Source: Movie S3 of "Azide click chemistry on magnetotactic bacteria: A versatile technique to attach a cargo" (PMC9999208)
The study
The authors grow Magnetospirillum gryphiswaldense MSR-1, a bacterium that makes intracellular magnetic particles (magnetosomes), with a modified amino acid, 3-azido-D-alanine, meant to place azide groups in the cell wall for attaching cargo. They test how different doses affect growth, cell shape, swimming and magnetic properties.

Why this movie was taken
It is one of three movies, one per dose, of live cells in an applied magnetic field. This one is the highest dose: the caption says 0.1 mM, but the main text gives 1.800 mM, so the exact value is unsure. The view is a single greyscale transmitted-light panel with no fluorescent marker. A field of plus or minus 3.5 mT is applied along the vertical (y) direction and switches every 2 s once turned on; when it is turned on is not stated. The paper describes a magnetic microscope with a 40x water-immersion objective for such recordings. Frame interval and scale are not given.

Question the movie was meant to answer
Do cells grown at this dose swim, and how do they behave before and during the switching field?

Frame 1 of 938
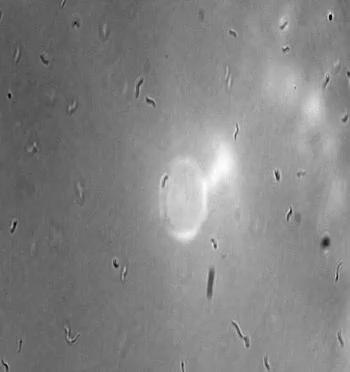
These are *Magnetospirillum gryphiswaldense* cells, short helical bacteria that normally swim with a flagellum at each pole, running either way along their axis. Inside, membrane-bound magnetite crystals are strung on the MamK filament into a chain, giving each cell a fixed magnetic dipole. A field therefore turns the whole body passively, like a compass needle, while the flagella supply propulsion. The azido-D-alanine should enter the peptidoglycan, the wall mesh that maintains the cell's helical shape; at this high dose it might disturb wall building, division or magnetosome formation. The switching field tests two things separately: turning reports the magnetic dipole, while travel along the axis reports working flagella.

At the start, the cells are sparse and mostly single, and many keep a curved or S-shaped body, so the wall still holds much of its spirillum form. Many lie near the field axis, but others are oblique or seen almost end-on, so alignment is partial at best; I cannot tell whether a field is already acting. A few longer, kinked or V-shaped forms could be dividing cells, since MSR-1 is known to bend at midcell as it splits its magnetosome chain, but two separate cells that merely overlap would look the same. One still frame cannot show whether any cell is swimming, or whether a kinked form is one body or two.

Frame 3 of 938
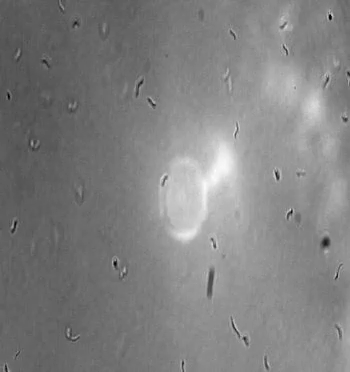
The cells are mostly jostling, tilting and rolling in place, with no coordinated turn that would point to the field switching in this interval. Individual bodies change differently: two near the top go from lying across the field axis to lying closer to it, while one near the lower left tilts away from it. Others swap between S-, C- and U-shaped outlines, as a rigid helix does when it rolls or tips, so the wall need not be bending. Brownian rotation could do this, as could counter-rotation of the body against turning flagella.

Most cells move much less than a body length. A few shift farther, including one near the lower right and one near the lower left that move in opposite directions along the vertical axis. Uniform flow would not do that, so weak swimming is possible, but two frames cannot separate it from diffusion. Several cells barely change, perhaps because they are attached to the glass.

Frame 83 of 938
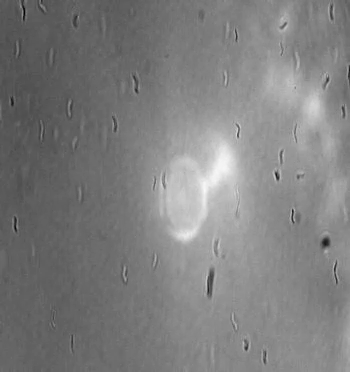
The magnetosome chains are now turning the population along the field axis: the turn begins around frame 5 and most free cells lie lengthwise by about frame 13, so a field most likely came on then. The oblique and end-on bodies seen before were probably cells with no strong field on them. The small hooked cell above the bright patch, lengthwise at first, swings through a crosswise arch at frame 7 and settles with its curve reversed, as a dipole that first pointed the wrong way should. These cells therefore still carry enough magnetite for a working dipole at this dose.

The turn also resolves two of the kinked forms: the V near the lower left comes apart by about frame 9 into a U-shaped cell that travels off and a slender one that stays, and the long body near the bottom right separates into two. Both were overlapping or briefly touching cells, not division figures.

Some cells also swim: one spirillum left of the central oval covers several body lengths along the axis between frames 30 and 83, always toward the upper end, and others head the same way. Aligned neighbours barely move, perhaps pivoting on the glass or lacking propulsion. Flow could carry free cells past attached ones, so a later U-turn on field reversal would be the stronger test. I see no such reversal yet. A few cells near the right side stay off-axis, probably stuck.

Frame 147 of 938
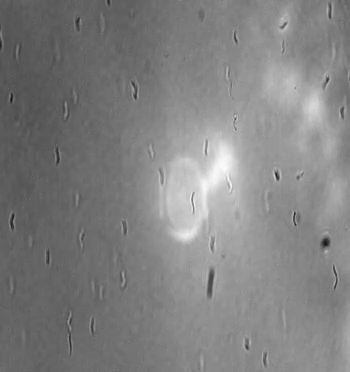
The spirilla are still locked to the field axis, and the free ones keep travelling the same way, toward the upper end. Beside the bright oval, a thin cell covers several body lengths by frame 147, passing an S-shaped cell that only creeps upward. Near the right side, two others leave upward faster. Such unequal, sustained speeds fit flagellar propulsion with the dipole acting as a rail. Flow sheared between depths could also give unequal speeds, so swimming is likely, not proven.

The shared direction, if active, suggests most swimmers have the same magnetic polarity, moving toward the same field pole. In other work, MSR-1 polarity can be mixed or biased by oxygen and field history.

No free cell I can follow makes a U-turn, so the field probably kept one sign throughout this interval. Several aligned cells barely travel, and the oblique ones near the right side remain, consistent with attachment.

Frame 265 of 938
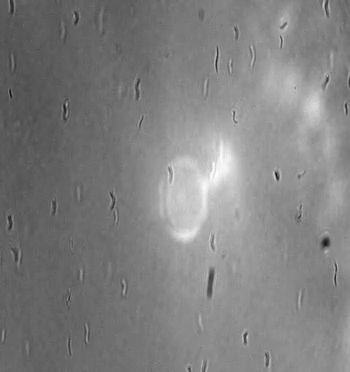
The field has most likely reversed, and the magnetosome chains have swung free cells around to carry on swimming the opposite way. The turn starts near frame 205 and alignment is poorest around frame 209, when many bodies across the field are bent, foreshortened or end-on; most are lengthwise again by about frame 230. One spirillum right of the oval climbs steadily until about frame 205, is heading down by about frame 229, and covers several body lengths at similar speed by frame 265. A second cell nearby also descends. Such a synchronous turn fits a flipped magnetic torque better than individual motor reversals, which MSR-1 can also make without turning its body.

This is the U-turn test I was waiting for. Slow neighbours, such as the hooked cell above the bright patch, barely move while the swimmer passes both ways, so bulk flow is now unlikely: at least some cells at this dose have both a working dipole and working flagella. The hooked cell still turns in place, passing crosswise around frames 211 to 217, so it has the dipole without the travel. The slow cells are probably immotile or tethered, and the oblique ones on the right still look stuck.

The steady phase before this flip lasted about 200 frames.

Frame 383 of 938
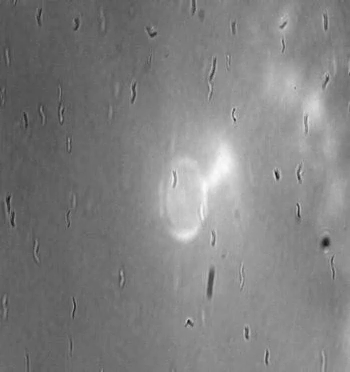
The field has now probably flipped twice more. Many free cells swing off-axis or foreshorten around frames 285 to 304, realign by frame 324, then do so again around frame 363. With the flip near frame 209, turns recur roughly every 77 frames; if that is the stated 2 s, about 38 frames pass per second, and periodic switching began only after a steady phase of about 5 s.

Swimmers follow: one spirillum descends past the bright patch until about frame 285, is seen end-on at frame 289, and has climbed back into the patch by about frame 309. Its body therefore turns over; the flagella do not simply reverse. After the last flip more travelling cells are already heading down than up by frame 383, though several are still turning.

The small hooked cell above the bright patch shows the dipole without propulsion: it stays in place, tips end-on as a ring at frame 363, then lies along the axis again. In other work, MSR-1 cells that have stopped swimming still rotate about their centre with the field (PMC6817740). A few cells are still crosswise or V-shaped at frame 383, perhaps because fewer magnetosomes or longer bodies, with more drag, slow their turn. The oblique cell near the upper right never responds, so it is probably stuck.

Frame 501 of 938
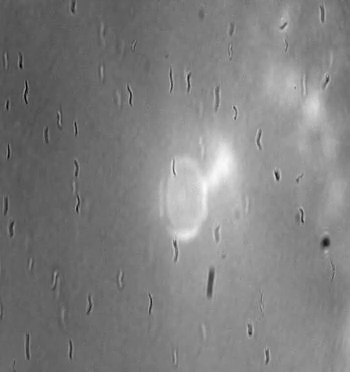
The field has most likely flipped once more, near frame 442, and swimmers again reverse travel with it. The U-shaped and oblique bodies at that moment realign by frame 462, and the flip comes about 75 frames after the previous one, close to the rhythm already seen. The downward travel that began after the earlier flip is now plain: several spirilla descend into the oval by frame 442, then what is probably the same pair climbs out and is well above it by frame 501. Each field sign thus sends these cells one way, as expected if the dipole steers a body whose flagella keep pushing the same pole forward.

The hooked cell above the bright patch tips end-on at frame 442, then lies in place with its curve facing the opposite side. A half-turn of its dipole would do this, without propulsion, though rolling could contribute.

The free crosswise and V-shaped cells are no longer visible in those postures by frame 403, fitting slow turning rather than lost magnetism. The oblique cells at upper right still do not respond.

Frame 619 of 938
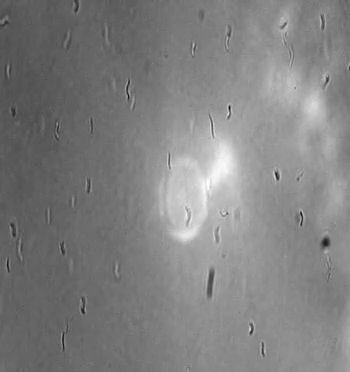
The field has probably flipped twice more, near frames 521 and 599, and both times the magnetosome chains carry the free cells through a U-turn. At each flip many bodies shorten to dots or rings, so much of the turn passes through the depth of the chamber. A dipole exactly opposing the field feels almost no torque, so wobble or thermal motion probably chooses which way each body tips. The U-shaped cell beside the oval, still crosswise at frame 619, may be a late turner.

Between flips, swimmers hold a steady speed: what looks like one spirillum left of the oval descends about three body lengths between frames 540 and 560, and again by frame 580. After the second flip, others climb. Not every swimmer obeys the majority: above the oval, one spirillum climbs about three body lengths between frames 545 and 565 while most travelling cells descend. Either its dipole points the other way relative to its leading pole, or its flagella are driving it with the opposite pole in front. The hooked cell and one on the oval's upper-left rim tip and realign in place, while the oblique upper-right cells still ignore the field.

Flips since frame 209 average about 77 frames apart, which keeps the estimate near 38 frames per second, if each is 2 s.

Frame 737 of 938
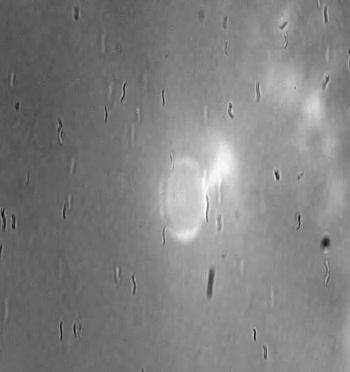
The magnetosome chains carry the cells through another probable field flip, near frame 675, and propulsion again follows the dipole. The crosswise U-shaped cell beside the oval is gone from that posture by frame 639, supporting a late turn. What looks like one spirillum leaves the oval and climbs several body lengths by frame 658. Around frame 678 many bodies are bent or oblique; by frame 698 nearly all free cells lie along the axis. Travel then reverses: two cells near the left edge descend about two body lengths between frames 717 and 737.

A few swimmers again run against the rest. Near the upper left, one spirillum descends steadily from about frame 617 while others climb past it. After the flip, another climbs more than two body lengths from the oval's upper-left rim between frames 717 and 737 while most swimmers descend. A minority of opposite swimming polarity would explain both, though flagella driving the other pole first could too.

Alignment and swimming show no obvious decline over these cycles. A short, curved cell near the left edge tips obliquely and realigns in place, and the hooked cell again reverses its curve, so both turn without travelling. The oblique upper-right cells remain unresponsive. Spacing from the previous flip, just under 80 frames, fits the existing rhythm.

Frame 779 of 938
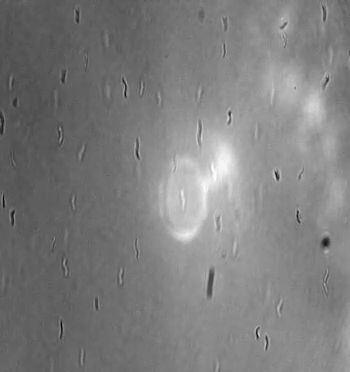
The magnetosome chains turn the population through another probable field flip, centred near frame 748, about 75 frames after the last and on rhythm. One slim spirillum above and left of the oval shows the whole U-turn: it descends more than a body length by frame 744, is curved and crosswise around frames 749 to 751, and is climbing by frame 758 at similar speed. Its flagella therefore probably keep pushing with little pause while the dipole swings the body. If each field phase is 2 s, the turn takes roughly 0.2 to 0.4 s.

After the flip, other swimmers climb too, including one that enters the oval from below and another rising along its right side. The spirillum that was climbing against the rest does the mirror image: it still rises up to the flip, shortens to a dot near frame 755, and is descending by frame 767. Because it too turns over and stays opposed, it is probably a cell of opposite swimming polarity and not one making a chance motor reversal.

A long, kinked body near the lower right is still L-shaped at frame 758, when most cells have realigned, and is lengthwise again by frame 767. This supports longer bodies or attached pairs turning more slowly, through drag or partial attachment. The hooked cell again turns in place, and the oblique upper-right cell stays fixed.

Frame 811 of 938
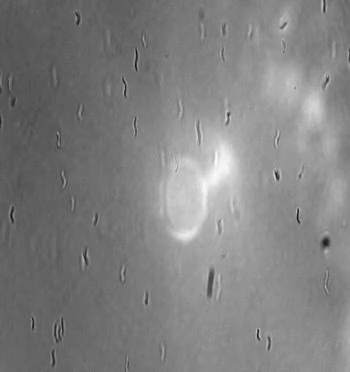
The cells are in a steady stretch of the field cycle: the magnetosome chains hold them along the axis while the flagella drive most swimmers upward. No turn appears in the 63 frames since the last flip, which fits the roughly 77-frame rhythm.

Two spirilla left of the oval share nearly the same lane. The leader climbs about four body lengths and slides past an S-shaped cell that stays put, while the follower covers five or more and narrows the gap. Farther left, another overtakes a nearly stationary cell. Such differences between neighbours in the same direction suggest propulsion varies from cell to cell, perhaps through motor output, flagellar number or contact with the glass; I cannot tell which, or whether the azido-D-alanine contributes. If a field phase is 2 s, a typical swimmer makes about six body lengths per second and the fastest about ten, including a faint one right of the bright patch. In other work, single MSR-1 cells swim at 30 to 60 micrometres per second (PMC6817740), so the pace here looks ordinary.

The cell of opposite polarity above the oval keeps descending, about three body lengths in this interval, while another swimmer climbs out of the oval past it. Two cells moving opposite ways in almost the same place cannot both be carried by flow. The hooked cell stays in place, and the oblique upper-right cell stays off-axis, as before.

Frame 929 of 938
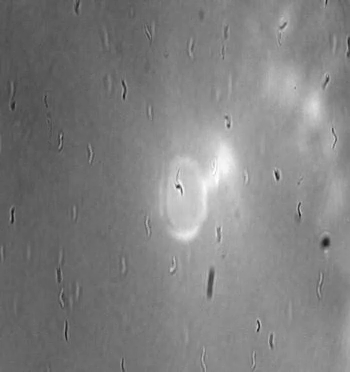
The magnetosome chains turn the population through two more probable field flips, near frames 825 and 903, just under 80 frames apart and close to the rhythm set earlier. At each, scattered cells lie crosswise or end-on, including one spirillum curved across the axis just above the oval, and nearly all are aligned about 20 to 25 frames later.

Between flips, what looks like one slim spirillum level with the oval's left side descends about seven body lengths from frame 850 to 890, a little faster than a typical swimmer. On the right, another descends faster still, at about eleven body lengths per second if the inferred frame rate holds. A third, above and left of the oval, appears end-on at frame 909 and is lengthwise about two body lengths higher by frame 929, so travel has reversed again. Inside the oval, two cells overlap or touch, one still bent off-axis; contact may delay its turn.

The hooked cell and the oblique upper-right cell stay in place. Throughout this movie, many cells grown at this high dose keep a working dipole and many swim, and the typical swimming speed is about the same in the last field phases as in the first; whether the dose weakens either needs comparison with untreated cells.

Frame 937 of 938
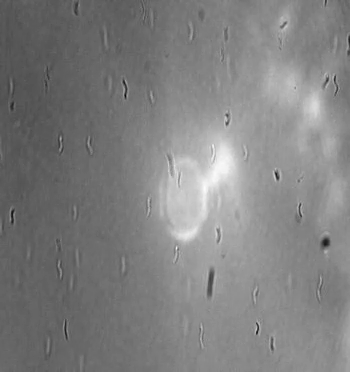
The spirilla are just past the last turn, with magnetosome chains holding them along the axis and flagella pushing the swimmers upward; no new flip shows, as expected about 35 to 40 frames into a phase. The two cells in the oval separate: they form a V at frame 932, then one slides out past the upper-left rim while its slimmer neighbour, probably the cell that was already aligned, stays behind. The bent cell was therefore probably a late turner overlapping or briefly touching its neighbour, not joined to it.

Near the right edge, one spirillum climbs over two body lengths. Near the bottom right, what looks like one cell climbs about three, passing a curved neighbour that hardly moves, which again argues for propulsion over flow. If these identities and the inferred frame rate hold, both exceed ten body lengths per second, at the top of the range in this movie. The swimmer left of the oval covers only about one, so propulsion still varies widely. The hooked and oblique cells stay put.

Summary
Each *M. gryphiswaldense* cell couples two systems: a magnetosome chain that turns the body like a compass needle, and flagella that push it along its axis. In frames 1 to 5 the cells lie at mixed angles and mostly jostle. Most free cells then swing onto the field axis by about frame 13, so a field probably came on near frame 5. Swimmers travel steadily upward until about frame 205, when the free cells swing round and most swimmers head down, the first of ten probable flips (alignment is poorest near frames 209, 287, 365, 441, 519, 595, 673, 749, 825 and 903). These average 77 frames apart; if that is the stated 2 s, about 38 frames pass per second and the steady phase lasted about 5 s. At each flip bodies bend, tip end-on or lie crosswise, most realign within about 20 to 30 frames, and swimmers reverse travel. A typical swimmer makes about six body lengths per second and the fastest exceed ten. A few swimmers run against the majority. Other cells turn in place without travelling, and a few oblique ones never respond, probably because they are stuck. Alignment and swimming speed show no decline over the ten flips.

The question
The movie answers partly. For the switching field the answer is clear: many cells grown at this dose align, and many swim and make U-turns with each flip. The best evidence is frames 199 to 265, where a swimmer reverses past nearly stationary neighbours, and frames 743 to 758, which catch a whole U-turn. Under the steady field (frames 13 to 205), free swimmers keep one direction. Before any field, only about five frames are available, showing mixed orientations and small movements, too little to establish swimming. The two lower-dose movies have longer field-free starts (about 100 and 45 frames) with no common orientation, then the same 200-frame steady phase and 77-frame rhythm; some of their cells travel before the field. Swimmers here move at about the same frame-to-frame speed as in the middle-dose movie, so no large loss of motility is apparent between those two doses. Cell numbers differ greatly and no untreated cells or scale are shown, so the movie cannot say whether the dose weakens motility or magnetism.

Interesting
1. Propulsion varies widely among magnetically aligned cells: the hooked cell above the bright patch turns at flips but stays in place, while fast swimmers pass slow ones. Lost flagella, stalled motors or adhesion could explain this. In other work, MSR-1 cells that stop swimming still rotate with the field (PMC6817740). The variation is clear; its cause is not. Staining flagella while tracking cells, across doses, would test it.

2. Roughly nine in ten tracked swimmers go the same way under each field sign, but a few do the opposite. One climbs above the oval while most swimmers descend, turns over at the flip near frame 749, and then descends among climbing cells. The population is therefore probably biased in magnetic polarity, not uniform. I am fairly sure of the bias and less sure that each exception is a true polarity difference, since flagella can also drive the other pole first. In MSR-1, polarity bias is set by growth in a field along an oxygen gradient and is lost under uniform oxygen (PMC13154873), so tracking cells after such growth would test it.

3. Kinked forms are of more than one kind. The V-shaped form near the lower left and the long one near the bottom right at frame 1 come apart within about ten frames, so they were separate cells overlapping or touching. A long body near the lower right instead stays joined and kinked from frame 743 to 767, and realigns after most others. It may be a dividing cell with a flexible midpoint, which would add drag and let its two halves turn separately, but adhesion is possible. Labelling membranes and magnetosomes during continuous imaging would test this, and whether azido-D-alanine makes such forms commoner.

